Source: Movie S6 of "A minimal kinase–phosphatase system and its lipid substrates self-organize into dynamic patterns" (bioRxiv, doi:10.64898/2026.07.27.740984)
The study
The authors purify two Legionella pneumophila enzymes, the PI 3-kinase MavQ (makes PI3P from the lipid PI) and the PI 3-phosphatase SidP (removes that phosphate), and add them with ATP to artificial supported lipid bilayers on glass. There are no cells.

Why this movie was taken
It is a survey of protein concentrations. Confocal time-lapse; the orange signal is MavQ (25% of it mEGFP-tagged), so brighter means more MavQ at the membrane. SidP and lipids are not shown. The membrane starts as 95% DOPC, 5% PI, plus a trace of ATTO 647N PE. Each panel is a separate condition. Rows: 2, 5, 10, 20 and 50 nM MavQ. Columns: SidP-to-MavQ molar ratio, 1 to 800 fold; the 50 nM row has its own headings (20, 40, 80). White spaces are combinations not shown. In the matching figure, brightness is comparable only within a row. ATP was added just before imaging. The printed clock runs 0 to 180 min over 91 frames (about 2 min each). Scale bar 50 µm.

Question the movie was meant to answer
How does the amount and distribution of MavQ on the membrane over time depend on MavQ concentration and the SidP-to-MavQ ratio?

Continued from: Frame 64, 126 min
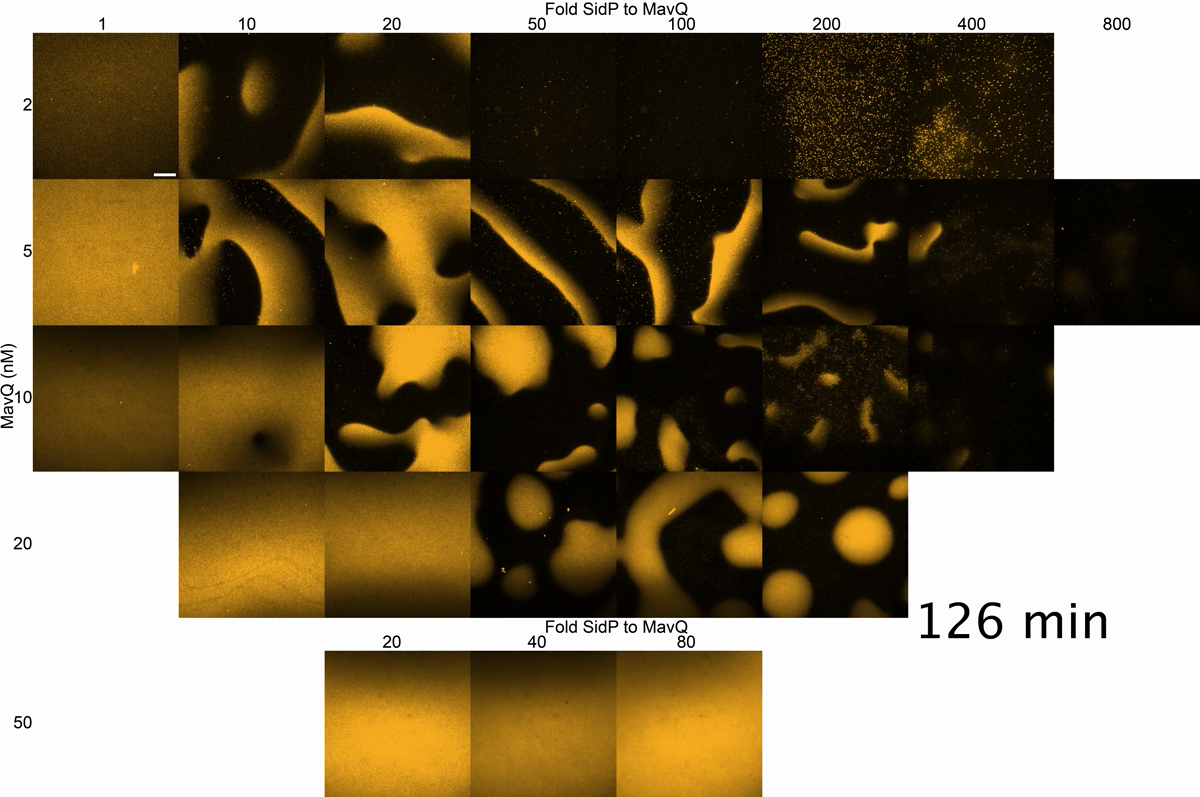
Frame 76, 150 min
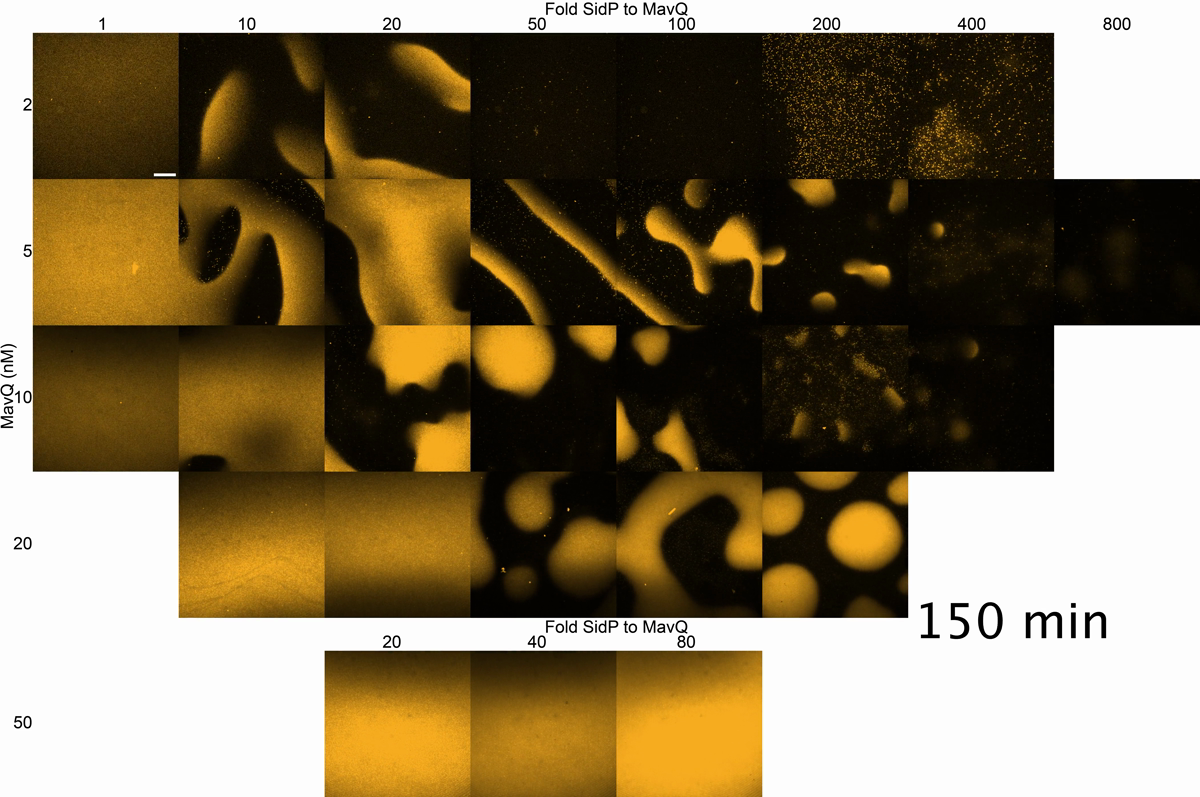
The lipid cycle is now eliminating small MavQ domains while large ones grow. At 10 nM, 50-fold, the isolated disc shrinks and disappears by about 146 min beside a large domain that gains about 15% in area. At 2 nM, 20-fold, an oval shrinks as it drifts and is gone by 150 min. At 10 nM, 20-fold, a finger's neck breaks by about 138 min, and the fragment retreats. At 20 nM, 200-fold, the central disc widens from about 118 to 149 µm. Small domains probably lose PI3P fastest across their edges, and the MavQ they release may also feed larger ones.

Compaction now reaches 5 nM: at 200-fold, bands break into short pieces and spots. At 50-fold, however, parallel bands advance broadside at about 4 µm/min, with a new one entering behind, so recruitment ahead and SidP clearance behind probably still drive travelling waves. At 2 nM, 20-fold, a band's end pinches off by about 142 min, then merges with a drifting patch.

At 10 nM, 10-fold, the last hole blurs into a broad dim zone while a new sharp-edged gap enters view, so kinase dominance there is incomplete.

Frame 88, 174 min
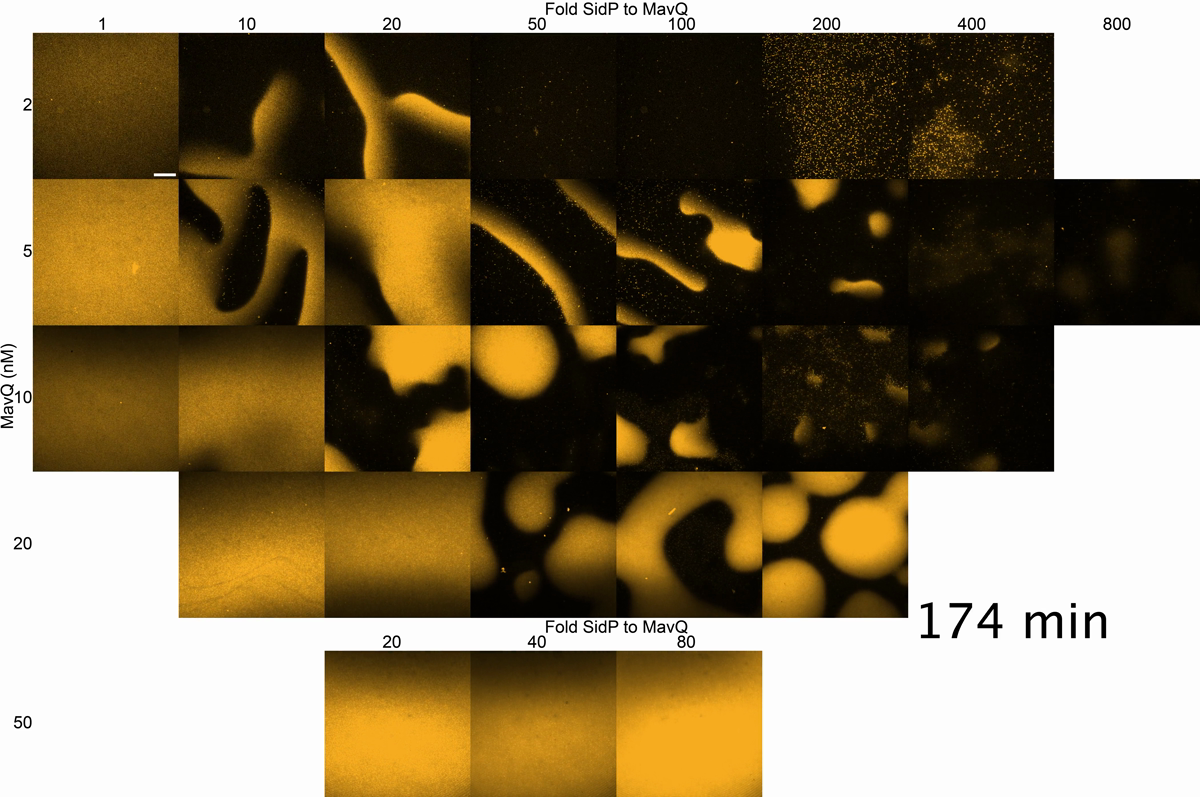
The lipid cycle is still running after almost three hours, and at 20 nM growth now ends in fusion. At 20 nM, 200-fold, the enlarging MavQ discs touch and merge, one pair by about 158 min and another by about 170 min, so MavQ-rich membrane comes to fill more than half the field despite the high SidP ratio. At 50-fold, the smallest disc shrinks almost to nothing beside growing neighbours.

Dilute membranes stay mobile. At 5 nM, 50-fold, two parallel MavQ bands advance the same way by roughly 70-80 µm without merging. Each probably leaves SidP-cleared membrane that must recover its PI before the next front can pass. Another band sweeps in at 100-fold, and the holes at 10-fold shift and stretch. At 2 nM, 10-fold, a patch joins a band entering from below. At 5 nM, fewer pieces remain in view at 200-fold, and the 400-fold spot shrinks away within the field by about 154 min, which fits PI3P loss.

At 5 nM, 800-fold, two faint fixed patches begin to blink out of step, each about every 8 min. Local PI3P build-up and removal probably alternate there, too weakly to launch a wave.

At 10 nM, 100-fold, the lower domains round up while the upper one grows pointed arms. At 10 nM, 10-fold, the sharp gap closes to a dim zone, so kinase prevails.

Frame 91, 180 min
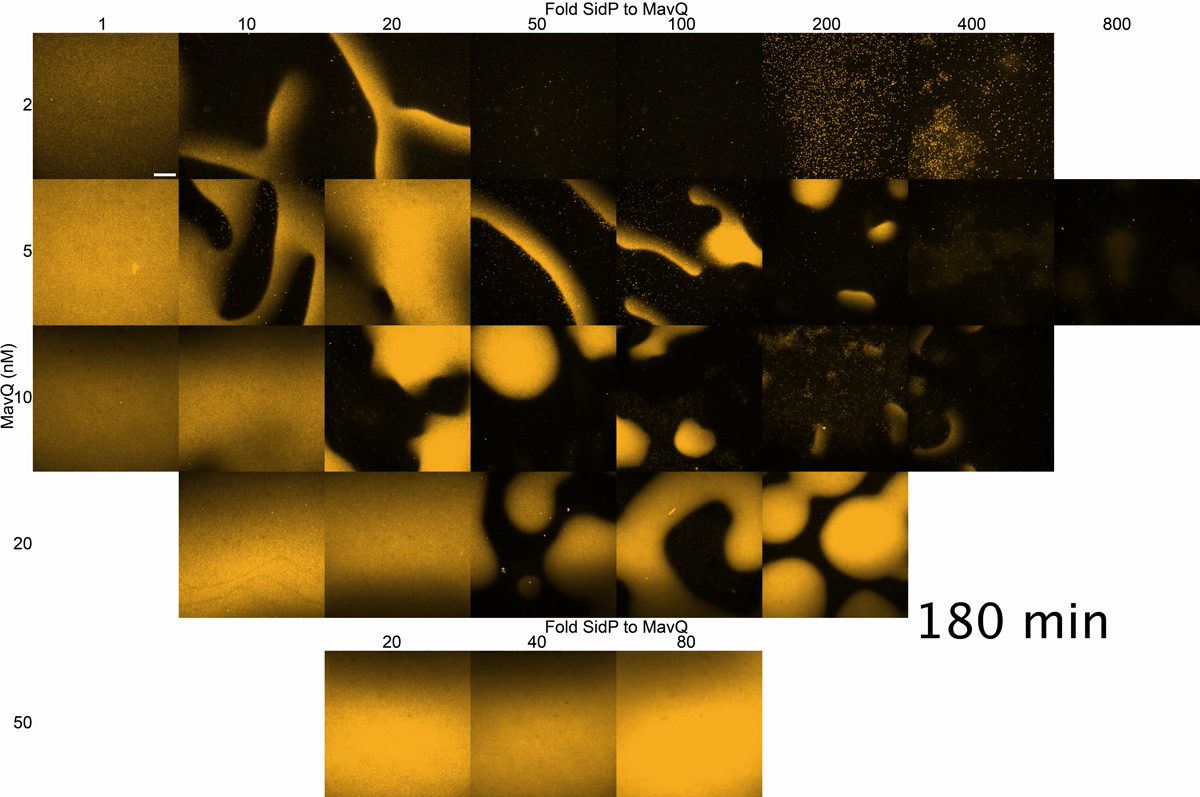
The lipid cycle is still turning over at three hours, so mobility has not stopped with age. At 5 nM, 50-fold, both MavQ bands advance another 20 µm or so in the same direction. At 100-fold, a new band enters behind the earlier one, and at 200-fold small pieces drift and change shape. At 2 nM, 10-fold, the band pushes further into view with its joined patch. Recruitment ahead and PI3P removal behind probably still drive these fronts.

At 10 nM, 400-fold, a faint patch grows into a clear MavQ crescent within 6 min, larger than the short-lived patches before it, while 200-fold fragments also rearrange. Excess SidP probably keeps these domains mobile by clearing PI3P before they can settle. At 5 nM, 800-fold, the two fixed patches still brighten alternately, one peaking at 176 min as the other dims.

Kinase gains ground at 5 nM, 20-fold, where MavQ fills much of a dim wedge, leaving a small notch. Over these 6 min the fused 20 nM, 200-fold domains grow only slightly and the filled 50 nM membranes barely change, consistent with kinase dominance at 50 nM and slow edge growth at 20 nM.

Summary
MavQ and SidP form a lipid cycle: MavQ spends ATP to make PI3P, and SidP removes it. MavQ probably binds where its product accumulates, while SidP and perhaps PI depletion supply a slower brake.

Most membranes held little MavQ at 0 min. MavQ then usually spread as a haze, was largely lost within a frame or two, and returned as sharp-edged rings, spirals or bands. This loss came by 2 min at 50 nM, at 4-8 min at 20 nM, 2-12 min at 10 nM, about 8-18 min at 5 nM and 22-34 min at 2 nM. Kinase-rich membranes then filled in, with 50 nM, 40-fold nearly even by 28 min and the last dim spot at 80-fold gone by 72 min, and they went on gaining MavQ long after.

After about 60 min, patterns diverged. At 2 and 5 nM, many bands kept travelling at a few µm/min, breaking and fusing to 180 min. At 10 nM, bands shortened into compact domains after about 100 min, although high-SidP membranes stayed mobile. At 20 nM, domains rounded up and grew; the central disc at 200-fold widened from about 70 µm (58 min) to 150 µm (150 min), then fused with neighbours. Continued movement suggests that ATP had not run out.

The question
The movie answers clearly for distribution and partly for amount. Low SidP ratios favour even coverage, intermediate ratios give holes and bands, and high ratios give isolated patches or almost no MavQ (58 and 86 min). More MavQ extends patterning to higher ratios: at 100-fold, 2 nM stays off, 5 nM forms bands and 20 nM forms broad domains. Ratio alone is not decisive, nor is SidP dose: at about 4 µM SidP, 5 nM MavQ is nearly off, 10 nM patchy, 20 nM forms discs that merge and 50 nM fills. Amount broadly falls with SidP at 5 and 10 nM, but not evenly: 5 nM, 20-fold ends with more MavQ than 10-fold, and at 20 nM the 200-fold membrane ends fuller than 50-fold. Time matters as well, since even the evenly covered 1-fold membranes brighten for the full 180 min. Patterning also concentrates MavQ: at 10 nM, 20-fold domains are brighter than the even 1-fold membrane. Amounts compare only within rows, the brightest late panels saturate, and each condition has one field.

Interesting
1. Small domains die while large ones grow. A 10 nM, 50-fold disc vanishes by 146 min as its large neighbour expands, and 20 nM, 200-fold discs grow until they fuse. Reaction and diffusion could create an effective edge cost, or MavQ self-association could. I am confident in the pattern, not the cause. In the study's companion movies, SidP and a PI3P probe both overlie MavQ domains, so the brake is not confined to cleared membrane. Photobleaching recovery and domains of set size would help.

2. Most patterning membranes pulse first (10 nM, 10-fold, filled at 10 min and nearly empty at 12 min). This suggests a delayed brake. The 1-fold membranes, and a companion control without SidP, brighten without this loss, which favours SidP over PI depletion alone. I am sure of the pulse, less so of the brake. Vary PI and SidP separately while imaging SidP and PI3P faster than every 2 min.

3. At 5 nM, 800-fold, two faint fixed patches blink alternately about every 8 min (160-180 min), like local oscillators too weak to launch waves. I am fairly confident of the blinking, but it spans only two or three cycles in one field. Longer, faster imaging would test it.

4. MavQ specks multiply at 2 nM, 200- and 400-fold, mostly by 18 min, and a dense cluster expands at 400-fold (58-150 min). They may be aggregates, bilayer defects or MavQ-SidP assemblies; I am unsure which. Test without ATP and with catalytically dead SidP or MavQ.

